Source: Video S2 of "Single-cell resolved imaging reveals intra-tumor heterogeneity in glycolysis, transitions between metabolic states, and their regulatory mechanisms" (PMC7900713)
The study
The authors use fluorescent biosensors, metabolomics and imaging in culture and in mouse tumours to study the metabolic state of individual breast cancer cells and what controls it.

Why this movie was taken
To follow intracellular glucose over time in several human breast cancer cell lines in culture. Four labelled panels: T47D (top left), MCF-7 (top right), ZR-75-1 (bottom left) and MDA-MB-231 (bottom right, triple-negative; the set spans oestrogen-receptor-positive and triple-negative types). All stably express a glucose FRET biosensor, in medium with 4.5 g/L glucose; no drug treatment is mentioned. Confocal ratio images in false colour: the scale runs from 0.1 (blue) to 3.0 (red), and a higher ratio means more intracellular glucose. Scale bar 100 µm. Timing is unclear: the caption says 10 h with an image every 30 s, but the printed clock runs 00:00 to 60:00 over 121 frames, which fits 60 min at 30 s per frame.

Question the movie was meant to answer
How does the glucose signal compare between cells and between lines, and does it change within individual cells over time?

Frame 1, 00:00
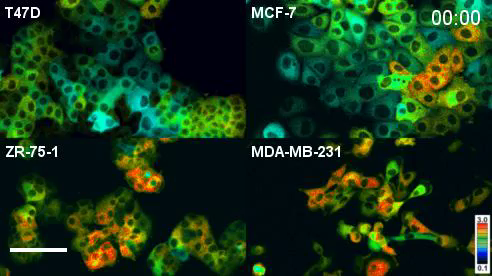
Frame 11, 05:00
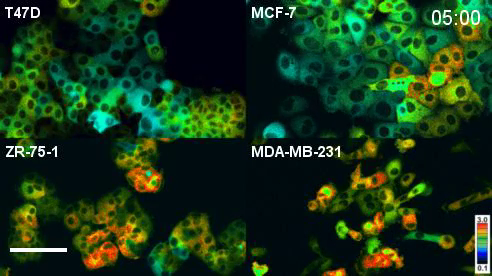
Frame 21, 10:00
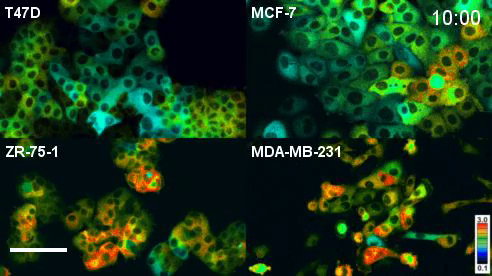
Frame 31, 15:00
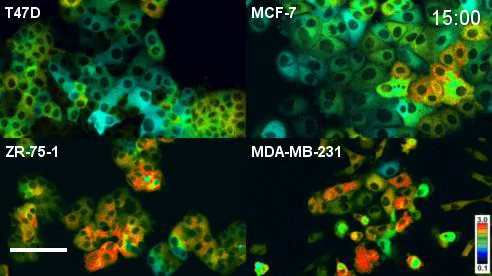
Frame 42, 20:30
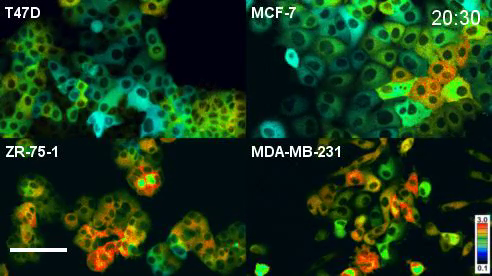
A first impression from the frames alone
Two cells swing repeatedly, with successive glucose lows about 34-38 frames apart. Seen: the MDA-MB-231 cell goes intermediate, low (about 15:00), higher (about 25:30), low (34:00), intermediate (42:00-44:30), with a clear nucleus. The MCF-7 cell starts intermediate, reads lower around 13:30-20:30, peaks near 25:30, is low around 34:00 and intermediate by 44:30, and barely moves. If frames are 5 min apart, the spacing is roughly 3 h. Established: classical glycolytic oscillations run over seconds to minutes, so this would be slower. Inference: delayed feedback on GLUT trafficking, on hexokinase, or through growth signalling could give repeated swings. Two cycles cannot separate rhythm from random wandering.

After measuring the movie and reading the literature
One cancer cell's glucose signal swings twice
In one of four hand-tracked breast cancer cells the glucose sensor fell close to its glucose-free reading, recovered and did the same again about three hours later, but other cells showed no shared rhythm and the matching MCF-7 case is partly spoiled by over-bright pixels.

In 1 of 4 hand-tracked cells the swing is clear. A single MDA-MB-231 cell at the top of the island, followed by its nucleus for 97 frames, has an approximate FRET ratio of 2.11, 1.31, 2.08, 1.31, 2.03, with lows at frames 30 and 69. Noise is about 0.03, the lows are unsaturated and the panel median barely moves. MCF-7 cells deprived of glucose in Video S1 read about 1.27 by the same conversion, so each low approaches the glucose-free reading although the medium holds 4.5 g/L. Against this, its brightness follows its ratio (r = 0.80), a neighbour abuts it, and my area check used a hue-based mask. pH effects are untested, since I found no mutant-sensor time-lapse.

The MCF-7 cell is weaker. Its first fall (frame 36) is clean, but at its second (frame 76) up to about 60% of sampled pixels are clipped, and these read lower. Unclipped pixels still fall and recover, so part is real. Its trace is no more periodic than smooth noise.

Rhythm is not shown. The edge cell fits a 42-frame sine with 94% of variance explained, matched by 0.25-1.75% of assumed smooth-noise surrogates; corrected for a choice among 17 variable tracks, about 4-26%. One neighbour dips at unequal gaps and another once. Automatic tracks give peaks in 4 of 17 variable MDA-MB-231 tracks, 1 of 4 ZR-75-1 and 0 of 8 MCF-7, at scattered lags; those tracks are unverified. The two named cells correlate at 0.78 across panels, which I cannot explain beyond chance between slow traces.

The paper's 10 h traces run to 600 min, so each frame is about 5 min and the spacing about 3.3 h, far slower than HeLa and DU145 glycolytic oscillations (0.005-0.17 Hz).

The source reports that MDA-MB-231 varies most and plots variance and endpoints; endpoint plots hide a cell that empties and refills. The nearest opened paper shows hours-long AMPK and NADH pulses in MCF10A, about 2.5 h under oligomycin, with spontaneous fluctuations restrained by PI3K/AKT. What is left as new is near-floor swings of a glucose sensor in one undrugged cancer cell.

Verdict: a large, reversible sensor swing in one cell is seen; that it is glucose is likely; rhythm and mechanism are untested. Recordings of 24-48 h, raw channels and the D183A sensor would decide.

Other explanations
1. Random fluctuation that happens to look periodic: about 55%, a subset of the best explanation. For: neighbours dip once or at unequal gaps; chosen by eye; two cycles; the corrected surrogate rate. Against: the uncorrected fit is rare.
2. Saturation or display scaling: excluded for the edge cell's lows (about 0% clipped); a substantial contributor to the MCF-7 second low.
3. Focus, shape, neighbour overlap or background offset: about 15% for the edge cell. For: brightness tracks ratio (r = 0.80); red neighbour abuts. Against: dim pixels mostly read high; lower FRET emission itself dims the cell; another cell dipped with no brightness link (r = -0.03). The unchanged area is weak evidence because the mask used hue.
4. Cytosolic pH or ionic change acting on citrine: about 15%, untested. The paper made a D183A sensor, but I found no time-lapse with it.
5. Environmental or instrument cycle: about 5%. For: the two cells' detrended traces correlate 0.78 at zero lag across panels, and a fixed spot in an MCF-7 neighbour ranged 1.65-2.09 (untracked). Against: panel medians move by only about 0.1, with no positive autocorrelation at lag 30-45.
6. Mitosis: not seen in either cell between its lows in the frames viewed.

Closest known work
PMC5730373 (opened; Hung 2017), the nearest: MCF10A cells show AMPK pulses averaging about 2.5 h under oligomycin at 17 mM glucose, irregular 1-3 h pulses, and spontaneous AMPK/NADH fluctuations restrained by PI3K/AKT. Same: asynchronous hours-long metabolic swings in mammary cells. What is left as new: a glucose sensor, an undrugged cancer line, near-floor depth, in one cell.
PMC7809366 (opened): 4.17 h dry-mass rhythm in several mammalian lines, emerging only when over 100 cells are averaged. Differs: 30 min mass spikes linked to the proteasome.
PMC10419005 (opened): NADH oscillations in HeLa and DU145 at 0.005-0.17 Hz, mostly after starvation; far faster.
PMC8718012 (abstract opening only): ultradian AKT phosphorylation rhythms.
PMC7900713 (source, opened): variance and endpoints only.

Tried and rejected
Shared period by optical-flow tracking of 162 points in four panels: mean autocorrelation negative at lags 30-50 in every line. This null is weak: the tracks are unreliable for fast MDA-MB-231 cells and I did not show that they recover the edge cell's swing. Whole-panel oscillation: only small slow drift. Area change: none, but with a hue-based mask. Sine fits: MCF-7 0.60 (0.45 over f1-109), right-hand MDA cell 0.38 at 27 frames, upper-left MDA cell 0.61 at the 60-frame search limit; none supports a common 40-frame period. The upper-left cell's track is interpolated between f79 and f97. Other movies too short or coarse. Ten searches found no direct match for slow glucose oscillation in single cancer cells; nine were run of the ten allowed.

